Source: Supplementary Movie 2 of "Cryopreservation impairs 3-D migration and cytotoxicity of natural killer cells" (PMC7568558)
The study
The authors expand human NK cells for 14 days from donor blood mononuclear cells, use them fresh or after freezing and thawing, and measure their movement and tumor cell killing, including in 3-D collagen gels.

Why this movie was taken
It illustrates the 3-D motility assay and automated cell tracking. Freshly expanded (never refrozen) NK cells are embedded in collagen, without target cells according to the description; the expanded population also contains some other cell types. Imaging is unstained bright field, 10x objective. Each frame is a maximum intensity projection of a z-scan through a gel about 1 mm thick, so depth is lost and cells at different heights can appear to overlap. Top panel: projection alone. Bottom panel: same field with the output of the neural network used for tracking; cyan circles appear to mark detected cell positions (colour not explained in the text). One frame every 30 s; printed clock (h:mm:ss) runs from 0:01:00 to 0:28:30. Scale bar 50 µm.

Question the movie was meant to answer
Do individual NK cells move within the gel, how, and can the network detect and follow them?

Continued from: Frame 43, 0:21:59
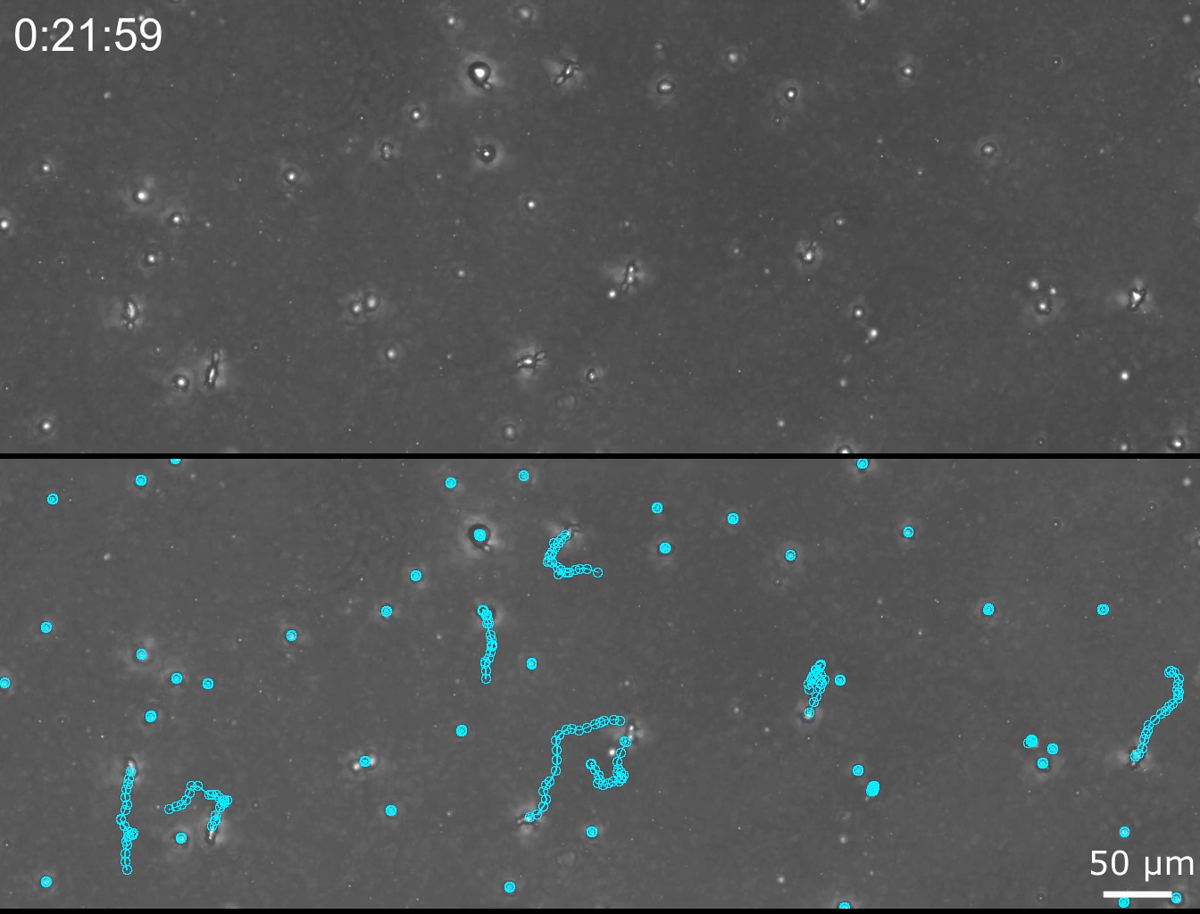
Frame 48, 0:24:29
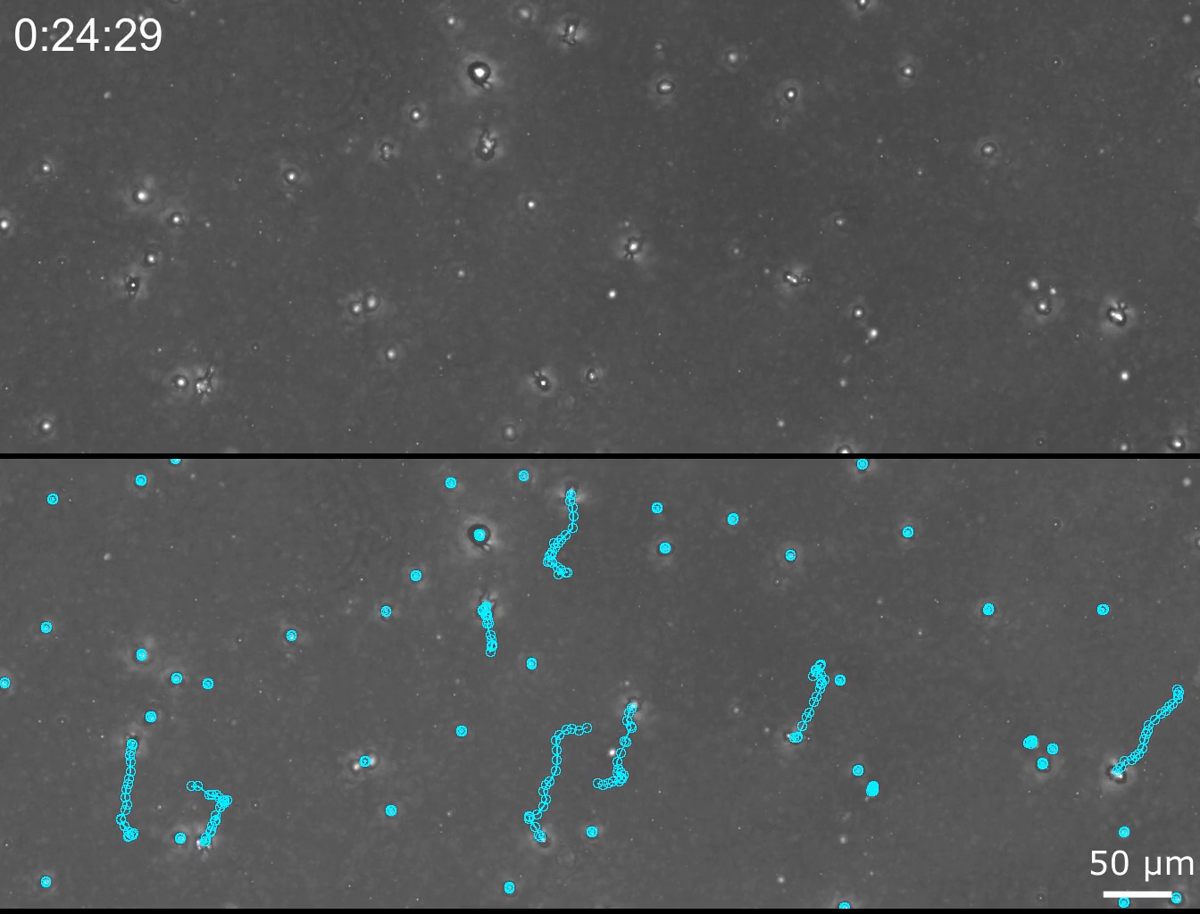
The motile NK cells are splitting again into runners and pausers, and the former runner shows that one cell can turn in different ways. It stalls from about 0:21:59 to 0:23:00 with several projections spread, then leaves on a sharply different heading, having earlier turned without stopping. A pause may therefore reflect how long rival protrusions take to resolve, or a tight pore, rather than being a fixed step of turning.

Its neighbour answers an earlier question: it crosses the runner's old route and continues on its own heading for about 20 µm, so again there is no sign of channel following. The uppermost central cell is now the fastest, running about 30 µm (12-13 µm/min). The latest arrival covers about 20 µm and then rounds up. The rightmost central cell advances until about 0:23:30, then stops.

The formerly forked cell slows, its body gaining about 10 µm, and becomes lobed close to a stationary cell; contact is unproven. The cell left of the central group regains projections but barely moves, so its rounding was reversible and it is probably probing. Residents stay immobile, although the large round cell's lobe now looks like a narrow-necked bud.

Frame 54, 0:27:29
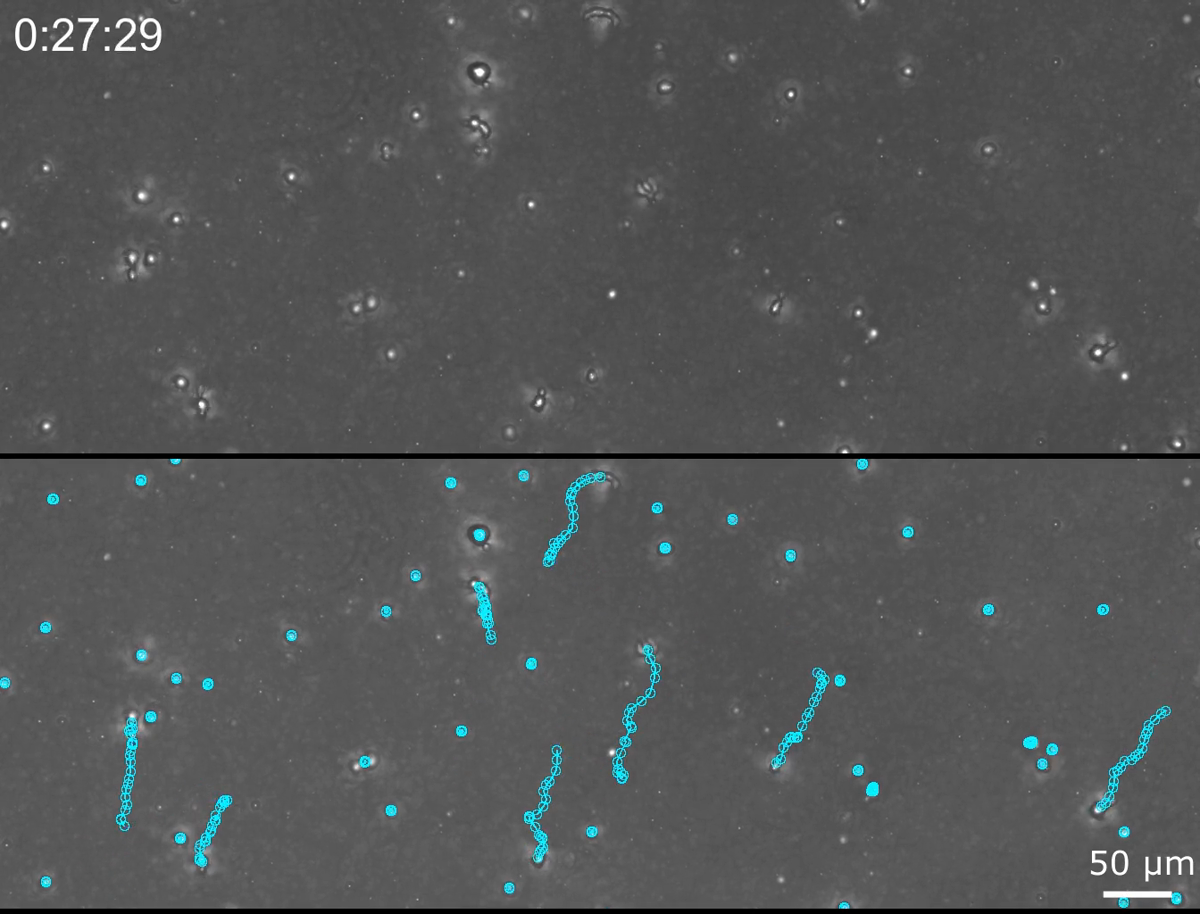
All eight motile NK cells now make net progress, about 12-45 µm in three minutes, so none has dropped out during the recording. The runner's former neighbour is fastest, about 14-15 µm/min, and it zigzags without stopping, probably by shifting its front between pores while contraction continues; by 0:27:00 it has spread into several side-by-side projections. The edge cell holds a straighter course at about 10 µm/min.

The rightmost central cell stays nearly paused until about 0:26:00, then resumes nearly its former heading, again suggesting that polarity can survive a stall. The uppermost central cell instead swings its front toward a new direction and ends broad and arched.

Neither suspected contact has become a lasting hold: the formerly forked cell moves about 12 µm on, past the stationary cell, and the cell left of the central group advances about 15 µm. The small stationary body reappears behind it, in its old place and with a clear gap, after about seven minutes of overlap. The latest arrival looks constricted in the middle, perhaps squeezing through a pore. Residents remain immobile.

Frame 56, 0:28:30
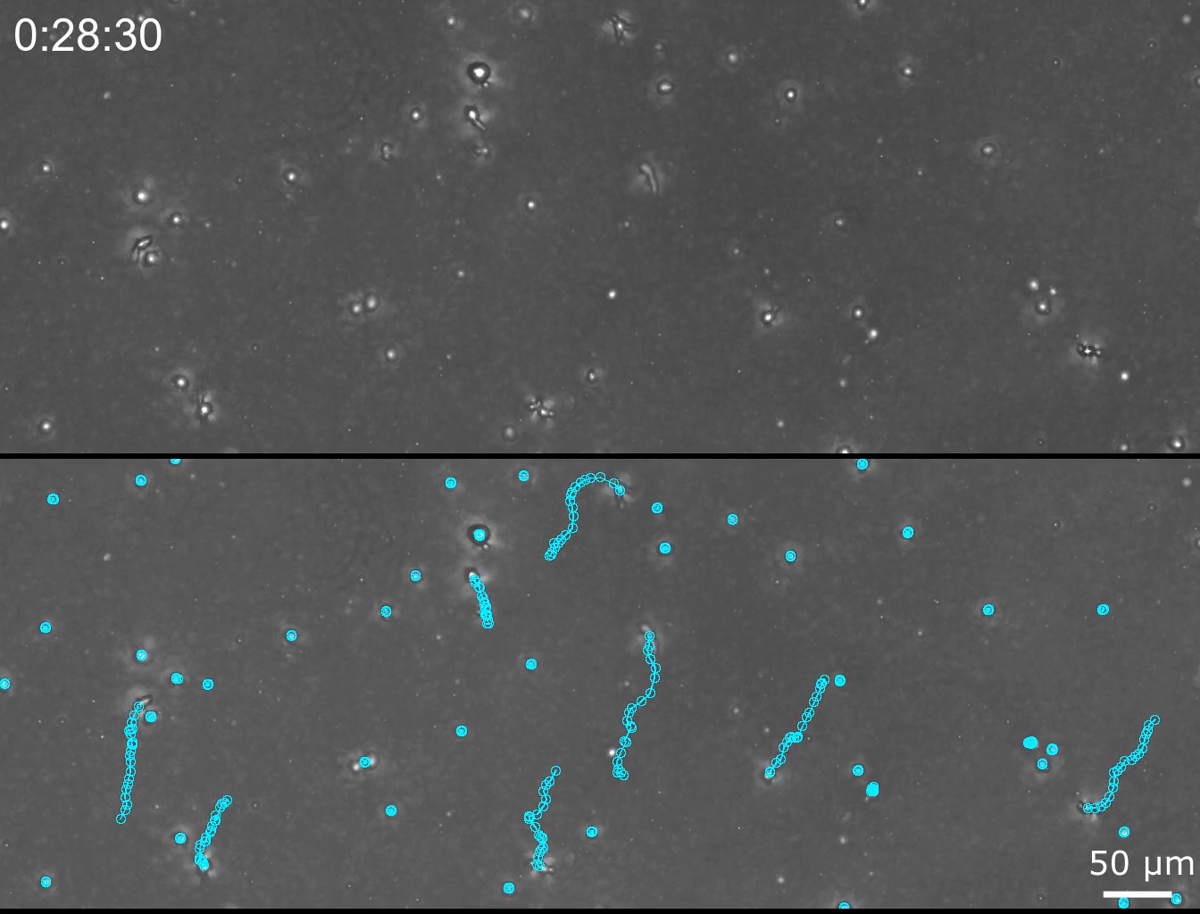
The motile NK cells end the recording as they have behaved throughout: some are running while others probe. The latest arrival changes from a constricted body to a slim spindle and advances about 14 µm in one minute alongside a stationary cell, without stopping. This supports the idea that it was squeezing through a pore. The uppermost central cell completes its swing onto a new heading even faster, about 17 µm in that minute, while its arched body breaks into several projections, so a branched outline does not by itself mean a stall. The edge cell bends its path but keeps moving at about 8 µm/min.

The former runner does the opposite, spreading star-like projections while its body advances only about 4 µm, as expected if several fronts compete and none has won. Its former neighbour resolves its own cluster of projections into a single spindle. The formerly forked cell almost stops.

The cell left of the central group moves on, farther from the small body. The residents never joined in. Over 27 minutes motility belongs to a stable minority; whether the others are resting NK cells, other types or dead stays open.

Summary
Expanded human NK cells in collagen appear to migrate in an amoeboid way. They extend a front into the pores and bring up the rear, probably by actin growth and actomyosin contraction, neither of which is labelled here. Six cells move from the start, one enters by 0:03:59 and another at about 0:08:00. All eight keep cycling between runs, slow phases and turns, while the residents stay put.

Runs reach about 10-15 µm/min over three minutes. The former runner ends roughly 220 µm from its start, while other initial movers gain about 85-155 µm in projection. Several cells re-orient around 0:11:00 while others speed up. At least twice, at about 0:07:00 and 0:20:00-0:21:59, a held-up cell escapes along one of two rival branches. All eight advance by 0:27:29. Rounding, stalling and confinement are reversible, and headings remain uncoordinated.

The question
The movie answers this partly. Individual cells clearly move within the gel: at 0:03:59 and 0:11:00 they take divergent paths past fixed neighbours, which excludes drift. Frames 0:16:29-0:28:30 show intermittent runs, shape changes and turns. The mechanism is inferred, NK identity is unproven without a marker, and movement in depth is lost.

The network follows all eight movers through shape changes and crossing paths. It is less secure for close or compact bodies: one pair shares a mark throughout, a bright body stays unmarked, two other bodies are marked only after a mover has passed them, and at 0:28:30 the small body left behind by one mover has no clear mark of its own. Error rates need manual comparison.

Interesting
1. Motility is a stable trait over 27 minutes: eight cells move among nearly 40 marked stationary bodies, no resident joins and no mover permanently stops. In another collagen assay about 18% of human NK cells spent almost all their time arrested (PMC6650390), so residents could include NK cells; other types or dead cells are also possible. I am confident of the split, not its cause. CD56/CD3 and viability dyes with hours of imaging would test it.

2. Turning and pausing are only loosely linked. The runner turns once without stopping (0:19:30) and once after a stall (0:24:29), another cell turns sharply twice without stopping (0:16:29), and the rightmost central cell resumes its heading after pauses (0:07:30, 0:27:29) yet reverses at 0:13:30. Polarity memory may outlast some pauses. I am moderately sure, since depth could mimic stalls. 3-D imaging of F-actin and collagen, with Arp2/3 or ROCK inhibition, would help.

3. The large cell, about 18 µm across, is round at 0:01:00, shows a lobe by 0:11:00, and by 0:24:29 carries a narrow-necked bud that rounds up by 0:28:30. The bud's bright centre shifts from about 6 to 11-12 µm from the cell's centre by 0:23:00, while the cell stays put. It may be a bleb, a budding fragment, or a small cell emerging from over or under it. I am confident of the slow change, not its nature. Single z-planes with membrane, lineage and viability markers would separate these.

